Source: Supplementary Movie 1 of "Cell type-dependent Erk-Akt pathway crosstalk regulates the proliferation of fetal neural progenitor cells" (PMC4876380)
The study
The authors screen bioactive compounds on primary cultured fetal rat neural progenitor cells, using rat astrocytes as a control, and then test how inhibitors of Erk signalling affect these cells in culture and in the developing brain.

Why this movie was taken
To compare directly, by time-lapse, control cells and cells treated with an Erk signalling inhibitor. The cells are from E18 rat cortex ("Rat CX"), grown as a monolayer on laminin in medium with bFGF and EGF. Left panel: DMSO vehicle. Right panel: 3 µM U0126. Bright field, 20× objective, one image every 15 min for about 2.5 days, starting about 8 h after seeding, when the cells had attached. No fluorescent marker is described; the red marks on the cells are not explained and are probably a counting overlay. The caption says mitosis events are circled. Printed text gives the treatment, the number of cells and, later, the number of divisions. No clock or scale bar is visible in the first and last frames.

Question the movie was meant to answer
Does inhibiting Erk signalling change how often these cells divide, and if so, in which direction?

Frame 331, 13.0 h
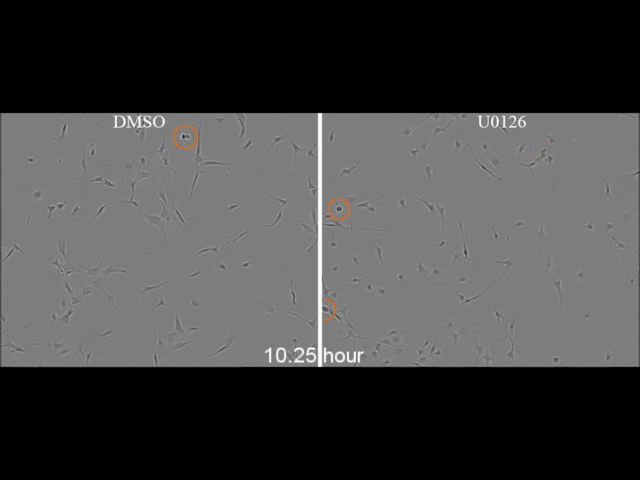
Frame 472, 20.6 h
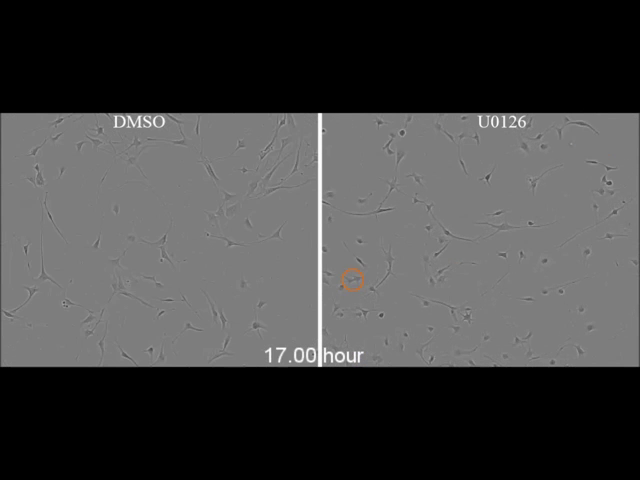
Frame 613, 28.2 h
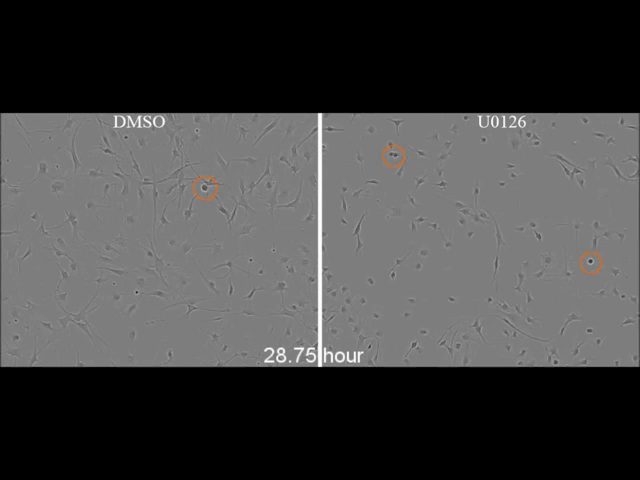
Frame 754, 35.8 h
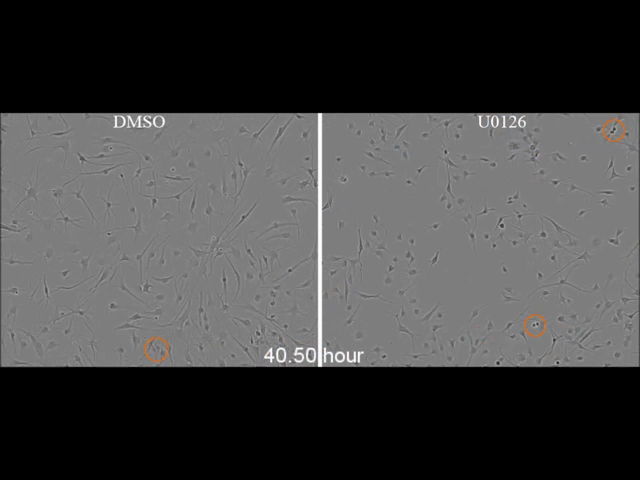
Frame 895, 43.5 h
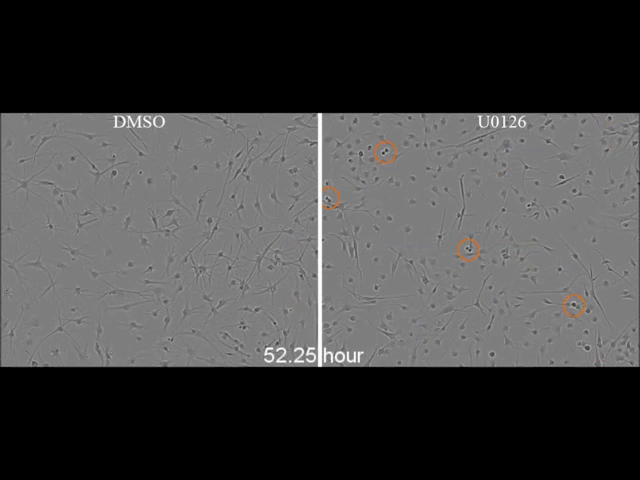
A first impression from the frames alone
Motility reverses: control cells start restless and become nearly fixed, MEK-inhibited cells start calm and keep moving. In my notes the DMSO layout changed almost completely between images at about 8-10 h, matched the treated culture by about 28 h, and then became a star-shaped network that barely moved. Treated cells showed the opposite ranking. A drug that only slowed or only sped movement would not cross over. Erk may drive adhesion turnover and migration early, then favour a settled, branched state. The excess of treated divisions began before the crossover, so motility and cycling may be separate outputs. Crowding is an unlikely cause, because the denser treated culture is the one that keeps moving. The crossover is seen; its cause is inferred.

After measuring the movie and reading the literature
Control cells settle; early restlessness may be missing frames
In the one filmed field of each kind, untreated fetal brain progenitors end up stiller than cells given a MEK blocker, but the apparent early reversal cannot be trusted because the untreated film seems to be missing stretches of time that its clock does not show.

Fetal rat cortical progenitors were filmed with vehicle or the MEK inhibitor U0126, one field each. What cannot be tested comes first: there is no replicate, no original time stamp, no washout and no marker, so no cause is established here.

On screen the crossover is present. After registration the control panel was the calmer one in 0 of 44 steps at 8-19 h, 14 of 36 at 19-28 h and 150 of 164 at 28-69 h. Cell bodies agree: 564 of 2852 control bodies were re-found within 4 px early, 12891 of 16171 after 44 h; for treated bodies 2107 of 3296 and 16063 of 23276. The late difference is real but small in distance, about a pixel per step, and treated cells also slow after about 40 h. Stage shake is larger in the control panel but does not make the early motion, as a flat cell stays put while its neighbours leave.

The difficulty is time. After 20 h the control panel has 16 abrupt breaks and the treated panel none; the imbalance holds at every threshold tried. At 62.50-62.75 h a nearly static network is suddenly rearranged and stays so while the clock advances 15 min. Missing images are the simplest reading, an inference. Before 19 h the whole control sequence may be sparse: one step changes more than a treated hour, and mitotic cores fade faster in 7 of 7 events, but not in the 2 events just after 19 h, when motion also slows. Against this, dwell estimates overlap, and the first two divisions look normally timed while surrounding cells still move. The early half is unresolved; I lean to missing time as a large part.

The late half survives, because gaps could only make controls look livelier. It may reflect controls leaving the progenitor state, as the paper's expansion and differentiation data suggest. Yet 3-day DMSO cells are shown Sox2/Nestin positive and their bright-field picture is not star-like, so I put this cause at only 45%. Crowding is not the main cause by local density. The paper does not discuss motility in the text and figures examined; the nearest opened paper, PMC5742229, links falling motility to differentiation without MEK inhibition.

More treated divisions were circled by 20 h (31 against 13), but on the same doubtful clock. The printed end counts (482 against 229 cells, from 97 each) leave the paper's direction intact. Raw time-stamped images would settle the early half.

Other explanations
A. Real Erk-dependent early migration, then settling (the reader's view). For: 0 of 44 early steps have control calmer, and the two early steps with compact daughter pairs also moved. Against: control clock unreliable; no perturbation timing. About 30% as a true reversal.

B. Pure stage drift. Against: stationary flat cell; 72 px search does not rescue the breaks. Under 5%.

C. Crowding. For: control detections fall 67 to 51 (8-17 h) then rise to 104 (29 h), so slowing accompanies filling. Against: later the denser treated field moves more; low and high local density give similar re-finding in most windows (control 8-14 h 0.17/0.19). Modest exceptions: control 14-20 h 0.20/0.27, treated 32-38 h 0.42/0.52. About 10% as main cause.

D. Static processes inflate late control image correlation. Real for whole images; cell-body counts show the same ranking, less strongly. Minor.

E. Breaks are physical disturbances of that well, not missing images. About 15%; would not explain the faster fading of mitotic cores.

F. U0126 acts through raised Akt (seen in Figs 2, 3) or off target rather than through Erk loss. Untested.

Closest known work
Nearest: PMC5742229 (opened). Same: tracked neural progenitors lose motility as neuronal differentiation advances. Differs: mouse radial-glia-like cells, EGF withdrawal, no MEK inhibitor. Left as new: in one field pair, MEK-inhibited rat progenitors in growth factors stay more mobile than controls after 28 h.
PMC4876380 (source, opened): same cells and drug; divisions and differentiation, no motility.
PMC9013340 (opened): tenascin-C loss lengthens neuroblast migration and shortens the cell cycle; adult cells, no inhibitor.
PMC4995508 (opened): active Raf-Erk drives neuronal differentiation; no tracking in the passages read.
PMC10042984 (opened) cites Moors et al. 2007 on Erk-dependent human neural progenitor migration; that paper was not found or read, a lead only. Nine searches found no MEK-inhibitor motility time course in neural progenitors; the open-access index is incomplete.

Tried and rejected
Phase correlation for early control shifts failed (spurious shifts above 100 px); bounded matching used instead. Orange-circle duration is no clock: about 2 images everywhere by annotation. Mitotic dwell as an interval gauge was inconclusive and went against a large gap effect. A 72 px search did not rescue most control breaks (a large later shift at 62.75 h was matched at 0.82). Local density did not explain motion. Gap lengths by lag matching (about 0.5 h to several hours) are too model-dependent for a total. A check stopped before the treated break test; checks completed it. No physical speeds: no scale bar.

